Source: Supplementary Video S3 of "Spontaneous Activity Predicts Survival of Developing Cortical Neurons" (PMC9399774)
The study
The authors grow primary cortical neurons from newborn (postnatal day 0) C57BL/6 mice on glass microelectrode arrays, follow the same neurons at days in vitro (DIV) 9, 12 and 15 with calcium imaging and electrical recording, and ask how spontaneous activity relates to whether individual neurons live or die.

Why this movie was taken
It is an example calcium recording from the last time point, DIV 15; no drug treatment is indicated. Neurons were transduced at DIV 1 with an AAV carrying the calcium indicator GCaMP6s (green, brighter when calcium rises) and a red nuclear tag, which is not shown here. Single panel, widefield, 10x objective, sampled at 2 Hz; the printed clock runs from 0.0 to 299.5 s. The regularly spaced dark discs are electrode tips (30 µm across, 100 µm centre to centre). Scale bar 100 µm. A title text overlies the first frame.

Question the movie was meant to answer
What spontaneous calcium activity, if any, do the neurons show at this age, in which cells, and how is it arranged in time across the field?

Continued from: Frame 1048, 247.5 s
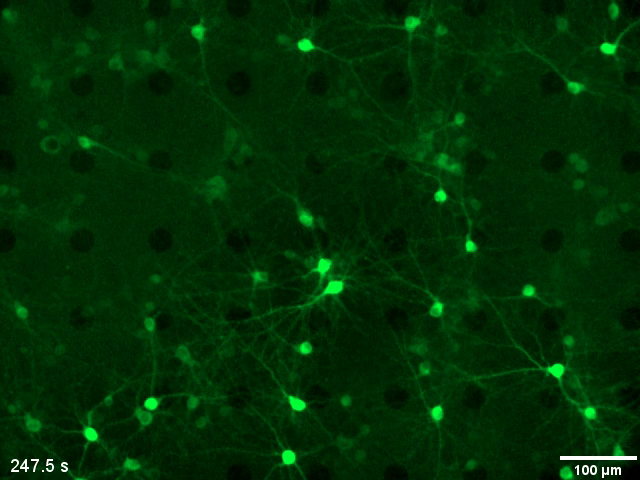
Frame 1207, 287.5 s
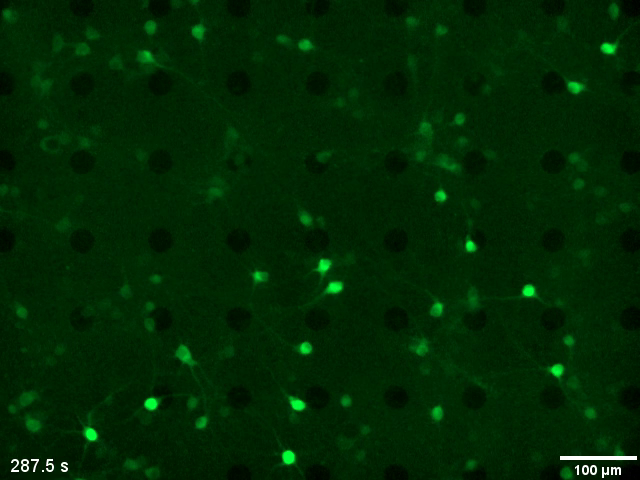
The central group keeps bursting about every 3 s, and members of the left-hand group join three of its bursts. Central arbors and mesh go dark at 254.5 s only between bursts: they relight at 256.0, 259.0, 262.0 and 265.5 s, with lower-left cells joining, among them the one with paired dendrites, dim at 247.5 s. A rhythm so like the early train's suggests that the same recovery process paces both.

At 268.0 s the upper-left cluster and some left-edge and bottom cells fire while central dendrites are lit, but the star-shaped neuron stays dim. It joins at 274.0 s, weakly, with the top neuron and left-edge cells; at 277.5 s the upper-left cluster fires strongly without it. The left-hand group therefore splits, and the two sets are not strictly exclusive, which weakens fixed mutual inhibition and favours weakly coupled, overlapping subnetworks.

The lower-right neuron is comparatively dim around 274 s, perhaps through adaptation or depressed input, but lights strongly, dendrites included, in a large central burst at 285.0-286.0 s. By 287.5 s most neurites are dark. An upper-left neuron and the paired-dendrite cell keep faintly lit processes, suggesting slow clearance or residual firing.

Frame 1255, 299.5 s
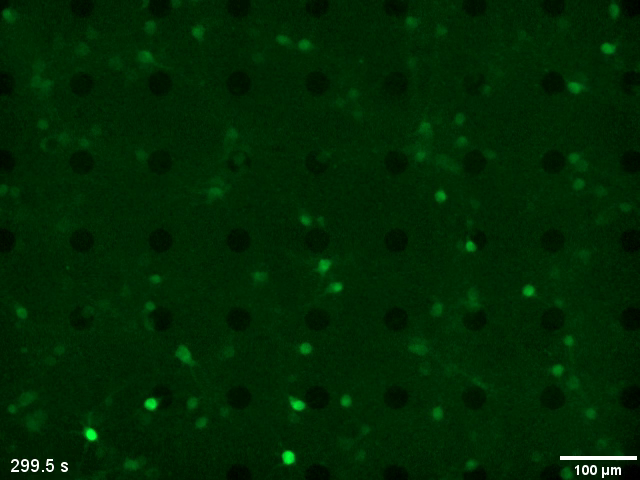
The central group's train runs down in a few weaker bursts, and the recording ends in a lull. At 289.5 s the central pair, a neuron right of centre, the paired-dendrite cell and several bottom cells relight their dendrites; fine neurites are mostly dark by 291.0 s, relight at 292.0 s, and after a fainter rise near 295 s light once more at 297.0 s. In that last burst the upper central neuron and the one right of centre still load their somata clearly, while the other central cell and the lower-right neuron barely rise, probably because recently used synapses release less transmitter or adaptation currents limit firing in some cells more than others. The star-shaped neuron stays dim throughout, so its joining at about 274 s was temporary, which again fits weakly coupled subnetworks.

By 299.5 s the central pair and the lower-right neuron are much dimmer than at 287.5 s, so much of their brightness then was accumulated calcium. A few bottom somata remain bright. The bottom-left one relights its processes in these bursts, so it participates despite a steady soma, whose signal is probably near the ceiling of the indicator or the recording.

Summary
These cultured cortical neurons form a network that alternates between silence and bursts. Spikes and synaptic drive raise calcium in dendrites and somata; pumps and exchangers then clear it, usually from fine neurites first. Recurrent excitation probably spreads each burst, while adaptation, synaptic depression or inhibition probably ends it.

From a quiet start, a central and lower-right group fired a small burst at 2.5-3 s and led a broad one by 8.5 s. Bursts then followed roughly every 3 s, and somata stayed loaded between them. At 49 s a second group, including left-edge neurons and the star-shaped cell, took over; it burst again at 53.5 and 61 s, largely taking turns with the central group, which pulsed on weakly to about 92 s. The second group then fired alone at 105.5-107, 112-113 and 116.5-117.5 s, partially at 151.5 s and broadly at 171-173 s, with only faint events at 198.5 and 209 s. The central group returned at about 230 s with a growing train, again about every 3 s. Parts of the second group joined it at 268, 274 and 277.5 s, and the train weakened to a last burst at 297 s.

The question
The movie answers this partly. It clearly shows spontaneous activity in many GCaMP6s-expressing cells, arranged as bursts that come in trains, with silences of up to more than 30 s, rather than as constant firing. Participation is selective: central and bottom somata still loaded at 78.5 s are mostly dim at 174.5 s, when the star-shaped neuron, left-edge cells and top neuron with a long process are loaded. Group size varies too: the 151.5 s burst recruits far fewer cells than those at 106 or 171 s. The frame at 150.5 s shows quiet between bursts.

Single spikes, exact firing order and unlabelled cells remain unseen, and steady bright somata are ambiguous. One field at one age cannot show how activity changes with development or relates to survival.

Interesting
1. Two intermingled groups fire in different styles: trains with a period near 3 s lasting about a minute or more in one, single bursts or up to three spaced some 4-8 s apart in the other. Adjacent top neurons belong to different groups, so distance alone does not explain membership. Central calcium fell while the second group fired at 49.5-51 and 61 s, which could be inhibition, yet both were active near 53, 268 and 274 s. They could be weakly coupled assemblies. I am confident of the alternation, less so of its cause. Trains of bursts are also known in other cortical cultures (PMC1420316; PMC3795681). Longer recordings of all cells, with and without GABA-A blockade, would test it.

2. Left-edge cells led the star-shaped neuron at 49, 105.5 and 171 s, and the bottom-right neuron was late at 107, 113 and 172.5 s and absent from the weaker bursts at 117 and 151.5 s. This could reflect stable synaptic routes or fixed excitability; several examples give moderate confidence. Faster imaging with electrode spike times, then silencing early cells, would separate these.

3. The ring-shaped cell brightened with either group, most strongly at 9-10.5 s, so it may receive input from both. Confidence is low: it could be a neuron or a glial cell responding to neuronal activity. The nuclear tag, NeuN and GFAP staining, and patch recording would help decide.

